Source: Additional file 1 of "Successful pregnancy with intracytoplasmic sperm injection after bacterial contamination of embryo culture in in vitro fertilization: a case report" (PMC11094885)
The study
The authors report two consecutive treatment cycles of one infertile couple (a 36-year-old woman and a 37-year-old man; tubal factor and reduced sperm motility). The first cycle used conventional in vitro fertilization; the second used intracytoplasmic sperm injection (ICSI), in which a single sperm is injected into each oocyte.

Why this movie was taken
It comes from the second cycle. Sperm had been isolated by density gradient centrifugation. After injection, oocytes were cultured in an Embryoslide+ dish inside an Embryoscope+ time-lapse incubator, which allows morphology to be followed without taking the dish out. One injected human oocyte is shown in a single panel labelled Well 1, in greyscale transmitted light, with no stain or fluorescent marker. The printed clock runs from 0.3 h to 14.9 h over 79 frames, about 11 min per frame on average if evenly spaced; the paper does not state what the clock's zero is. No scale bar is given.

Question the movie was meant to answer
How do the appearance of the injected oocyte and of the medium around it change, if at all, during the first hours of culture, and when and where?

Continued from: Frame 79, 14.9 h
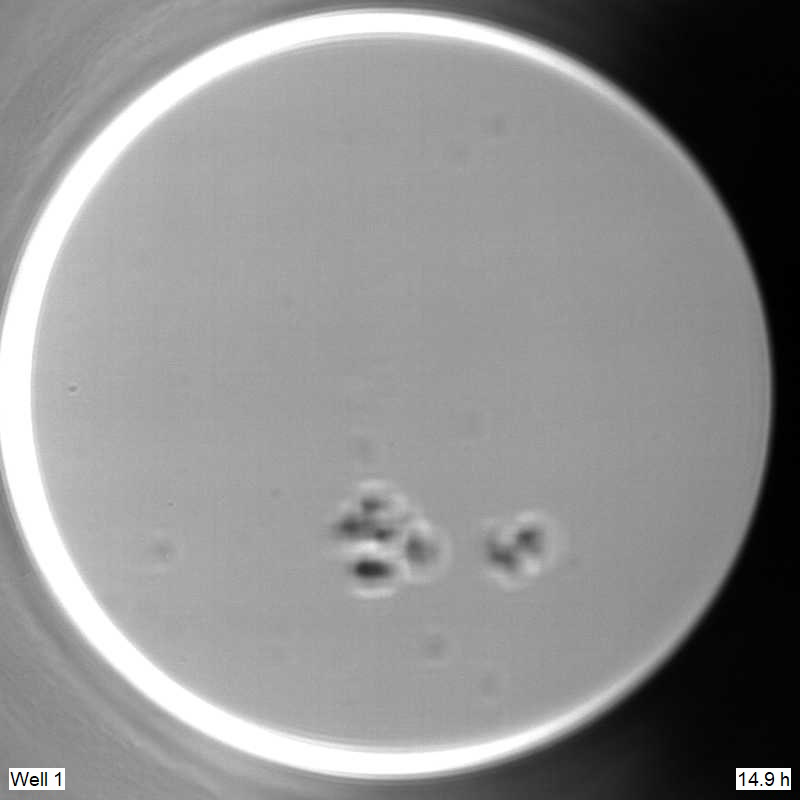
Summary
A human oocyte after ICSI normally extrudes a second polar body and forms pronuclei inside its zona; neither was identified here. At 0.3 h the oocyte was smooth and evenly granular, with sparse cumulus cells outside, but a thin beaded strip already lay between oocyte and zona on the side away from the main cumulus cluster. The oocyte drew back slightly, and from about 3.5 h the particles in that strip became more distinct. By 5.6 h they formed a packed crescent indenting the oocyte, and by 7.5 h fine granularity covered the adjacent half, obscuring the oolemma there. The contents then darkened and swelled: by 13.5 h the enclosed sphere was about 40% wider than the oocyte at the start, roughly 2.7-fold in volume if spherical, adding volume at a nearly steady rate after 9 h. The zona thinned to about half without visible breach. Oocyte and zona were absent by 13.8 h, most likely removed, leaving small clumps, probably cumulus cells. The study's companion movie shows bacteria pouring out of the infected oocyte after its zona was opened, so bacteria multiplying under the zona and displacing a dying oocyte is the best reading; lysis and osmotic swelling may contribute.

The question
The movie answers when and where the appearance changed clearly. Visible change began in the space between oocyte and zona: the thin granular strip of 0.3 h is a dense crescent at 5.6 h. By 9.1 h the oocyte's outline is lost and fine granularity darkens that side; by 13.5 h the sphere is greatly swollen and its largest inclusion has faded. The surrounding medium stayed essentially clear, with only a few specks, even at 14.9 h after the oocyte had gone. The companion movie identifies the growth as bacterial, but the source, the species and the time of oocyte death cannot be determined, nor whether the first granules at 0.3 h were already bacteria.

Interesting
First, growth seems confined within the zona. Bacteria may have entered with the injected sperm, and antibiotic in the medium or nutrients from the oocyte could explain the clear exterior; culture media usually contain antibiotics, yet contamination still occurs despite gentamicin (PMC10024385). The confinement is fairly certain, its cause is not. Culturing or sequencing the semen, follicular fluid, medium and zona contents, with antibiotic sensitivity testing, would test this.

Second, the zona thins more than stretching alone predicts: a shell of constant volume would keep roughly two-thirds of its thickness at this expansion, but only about half remains. Compression of the gel or enzymatic digestion could do this. I am only moderately sure, because the outer edge is diffuse. Measuring zona volume through focus, and comparing with osmotically swollen zonae or zonae exposed to microbial proteases, would separate them.

Third, cumulus cells keep remodelling to about 13 h beside the failing oocyte, so any toxicity may act mainly inside the zona. The movement is clear, but viability is uncertain because apoptotic cells also bleb. Membrane-integrity and caspase dyes on similar cells would help.

